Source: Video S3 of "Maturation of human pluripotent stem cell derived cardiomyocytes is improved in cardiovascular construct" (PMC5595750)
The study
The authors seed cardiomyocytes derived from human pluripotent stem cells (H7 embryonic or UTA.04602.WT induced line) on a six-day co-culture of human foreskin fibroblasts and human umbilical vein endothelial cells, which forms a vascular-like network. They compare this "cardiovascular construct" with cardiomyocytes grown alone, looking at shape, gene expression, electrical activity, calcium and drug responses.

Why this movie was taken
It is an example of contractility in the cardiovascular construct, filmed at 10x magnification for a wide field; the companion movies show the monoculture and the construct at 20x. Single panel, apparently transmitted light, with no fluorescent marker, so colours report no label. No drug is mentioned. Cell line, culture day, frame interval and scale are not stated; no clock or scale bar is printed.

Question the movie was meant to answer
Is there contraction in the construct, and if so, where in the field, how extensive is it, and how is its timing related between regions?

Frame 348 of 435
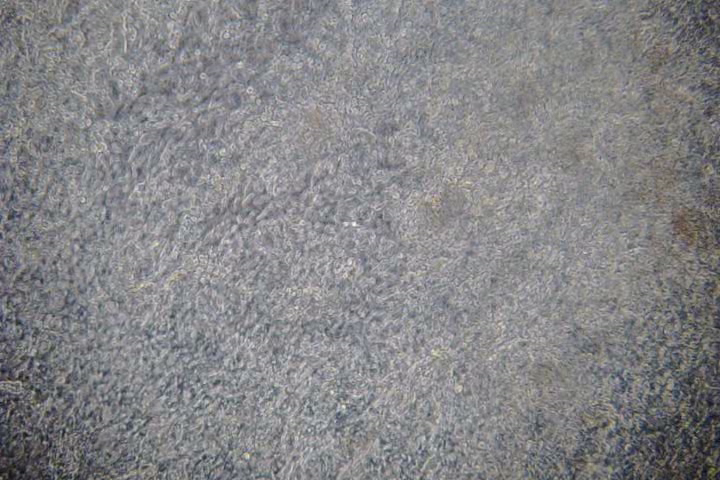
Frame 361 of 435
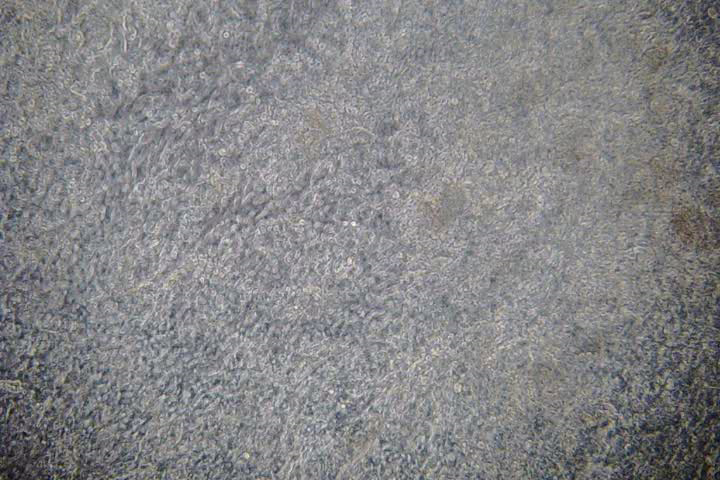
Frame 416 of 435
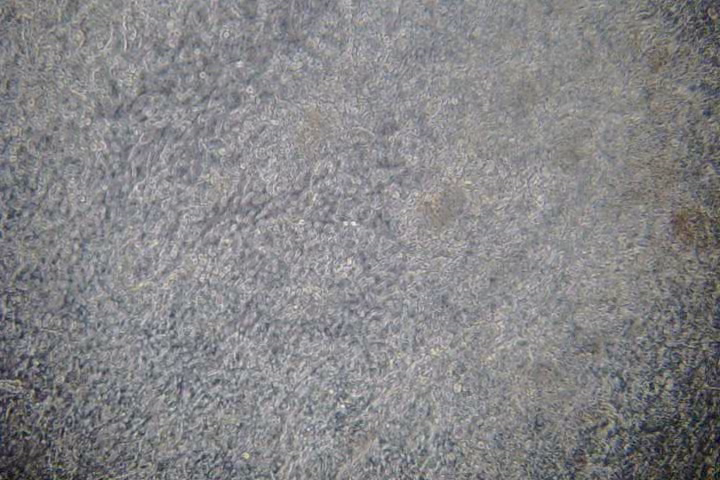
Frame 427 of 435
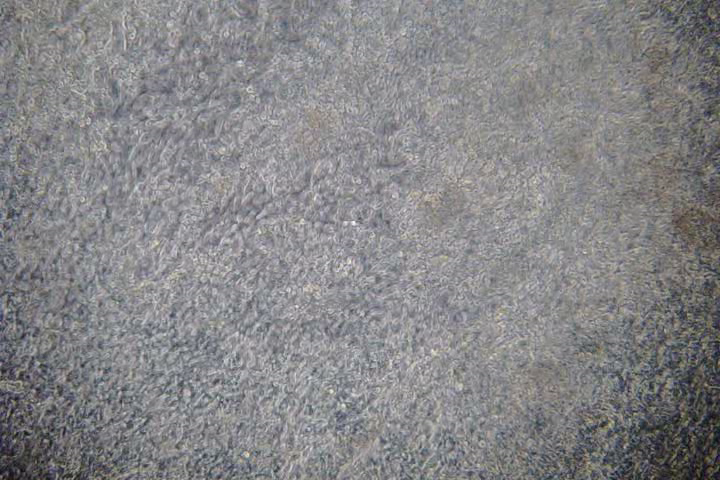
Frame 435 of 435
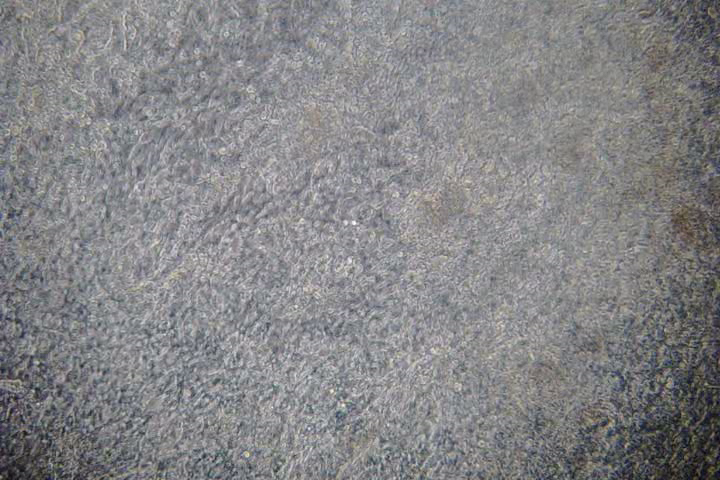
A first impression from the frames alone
The last beat follows a roughly halved rest but keeps the usual size and duration. Using the timings in the notes, the time from half-relaxation to the next onset is usually about 17 to 21 frames, but only about 11 before the last beat (408 to 419). Even so, that beat reaches the usual size and is half relaxed about 13 frames after onset (419 to 432), within the 12 to 13 of the other beats. In many heart muscle preparations a premature beat has a shorter action potential and is weaker, because calcium release has not fully recovered. Equal size and duration suggest that this construct recovers quickly, relies substantially on calcium entry across the membrane, or has a motion limited by matrix stiffness so that weaker force is hidden. The sample is a single beat.

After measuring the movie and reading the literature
One early heartbeat is almost as strong
In one film of lab-grown human heart muscle, the last of fourteen beats came about a quarter of a cycle early, moved the sheet slightly less than the others and for nearly as long, which is too little evidence to say how the tissue recovers.

The decisive tests, graded early stimuli with calcium, voltage or force, cannot be run on this film, so the proposed mechanism stays untested. What can be checked is whether the last beat came early and was unchanged.

It came early in frames: 1 beat of 14. After removing drift and rotation, one motion pattern rises and falls fourteen times. Twelve intervals span 29.3-33.2 frames; the last is 24.1. The rest before it is 13.05 frames against a mean of 20.3, cut by a third rather than halved.

Whether real time was short is likely but not proven. Keyframes are regular. When I removed eight frames from other rests, the jump was usually visible, and frames 414-418 show none. Three raised steps at 411-414 are as large as many such cuts, however, and look like stage motion without being proved so. The sheet was also less relaxed at this onset than before the other twelve, but tracking offset weakens that argument.

"Usual size" does not quite hold. The stroke is 93-95% of usual and the smallest of fourteen in every version of the measurement, though these share the same pixels and the shortfall is about 1-2 SD. Duration is 96-97% of usual, second shortest. One imposed control, weaker and one frame shorter, was detected, so a large loss would have been seen; a 5% one is at the limit.

The biology that follows is small. At 77% of the usual cycle, with the sheet about 90% relaxed, ordinary and unusually fast recovery predict nearly the same picture. By an assumed cube-root rule the beat should shorten by less than one frame. Motion may hide weaker force. Neither other movie has an early beat (0 of 2); the monoculture has one long rest, followed by a beat of about usual size, weak evidence that nothing here is special to the construct.

The paper uses the film to show large synchronous areas. The passages, Figs. 1, 3, 5 and 6 and the supplement text contain no early beat or plot against rest. The nearest work opened plots video contraction strength against interval in mouse sinoatrial tissue, with weak correlation in some samples (PMC5968354); irregular spontaneous intervals in human cells are described by the same group (PMC6403385).

I read it as a probable spontaneous, mildly early beat with near-normal, slightly smaller motion: an ordinary event. It would need repeated early stimuli to say more.

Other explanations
1. Lost camera frames making a normal interval look short: about 15%. For: three raised steps at 411-414, as large as many simulated cuts; no time stamps; an encoder cadence cannot show losses before encoding. Against: the raised steps are three in a row, more like stage motion than one cut; steps 414-418 are quiet; the sheet was less relaxed than before any of the other 12 onsets, as expected if less time passed. That last point is weakened because residual shortening at +8 to +10 frames was already the highest of 13 (0.098; others up to 0.078) and flat, and because of tracking offset.
2. Special fast calcium recovery or reliance on membrane calcium entry (first reader): about 5%. For: 1 beat, little loss. Against: stroke smallest of 14; mild test; no calcium, voltage or drug; nothing special to the construct shown.
3. Ordinary mild weakening and shortening after a short rest: about 10% as a demonstrable effect, compatible with the best reading. For: size 1st and duration 2nd lowest of 14. Against: both within about 1-2 SD.
4. Stiffness hiding weaker force: possible contributor, untested, not exclusive. The tracker control tests tracking, not force.
5. A different focus: not testable; patch timing scatter 0.4-0.8 frame.

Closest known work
Nearest: PMC5968354 (passages opened): video contraction strength against beat interval in mouse sinoatrial tissue, mostly positive, some weak or negative. Same kind of measurement; differs in tissue. What is left as new is only one early beat in a human co-culture.
PMC6403385 (passages opened; same Tampere group): spontaneous interbeat intervals and field potential durations in human iPSC cardiomyocyte aggregates; electrical, no contraction size, outlying intervals filtered out.
PMC7511828 (passages opened): paced iPSC cardiomyocyte sheets with motion vectors; cites negative force-frequency in monolayers; steady pacing, not one early beat.
PMC7031392 (passages opened): restitution functions for iPSC tissue rings from simulation; no contraction.
PMC8802108 (passages opened): irregular interbeat intervals in hPSC cardiomyocytes with aminophylline; no size of early beats in the parts read.
PMC5603111 (not opened, search listing): force-frequency in hESC engineered tissue.

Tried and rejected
Raw frame difference and brightness as beat signals: dominated by keyframe jumps every 10 frames. Raw patch displacement: dominated by drift and rotation. Duration against rest among the other beats: r = -0.37 over 18-22 frames, opposite in sign to restitution but range too narrow. Activation order: underpowered. Repeated or spliced segments: best distant correlation 0.81, no exact repeat. Dropped-frame simulation: inconclusive at 411-414. "The sheet was less relaxed, so no frames were lost", used in my first draft, is now kept only as weak evidence. By eye, no size difference could be judged.

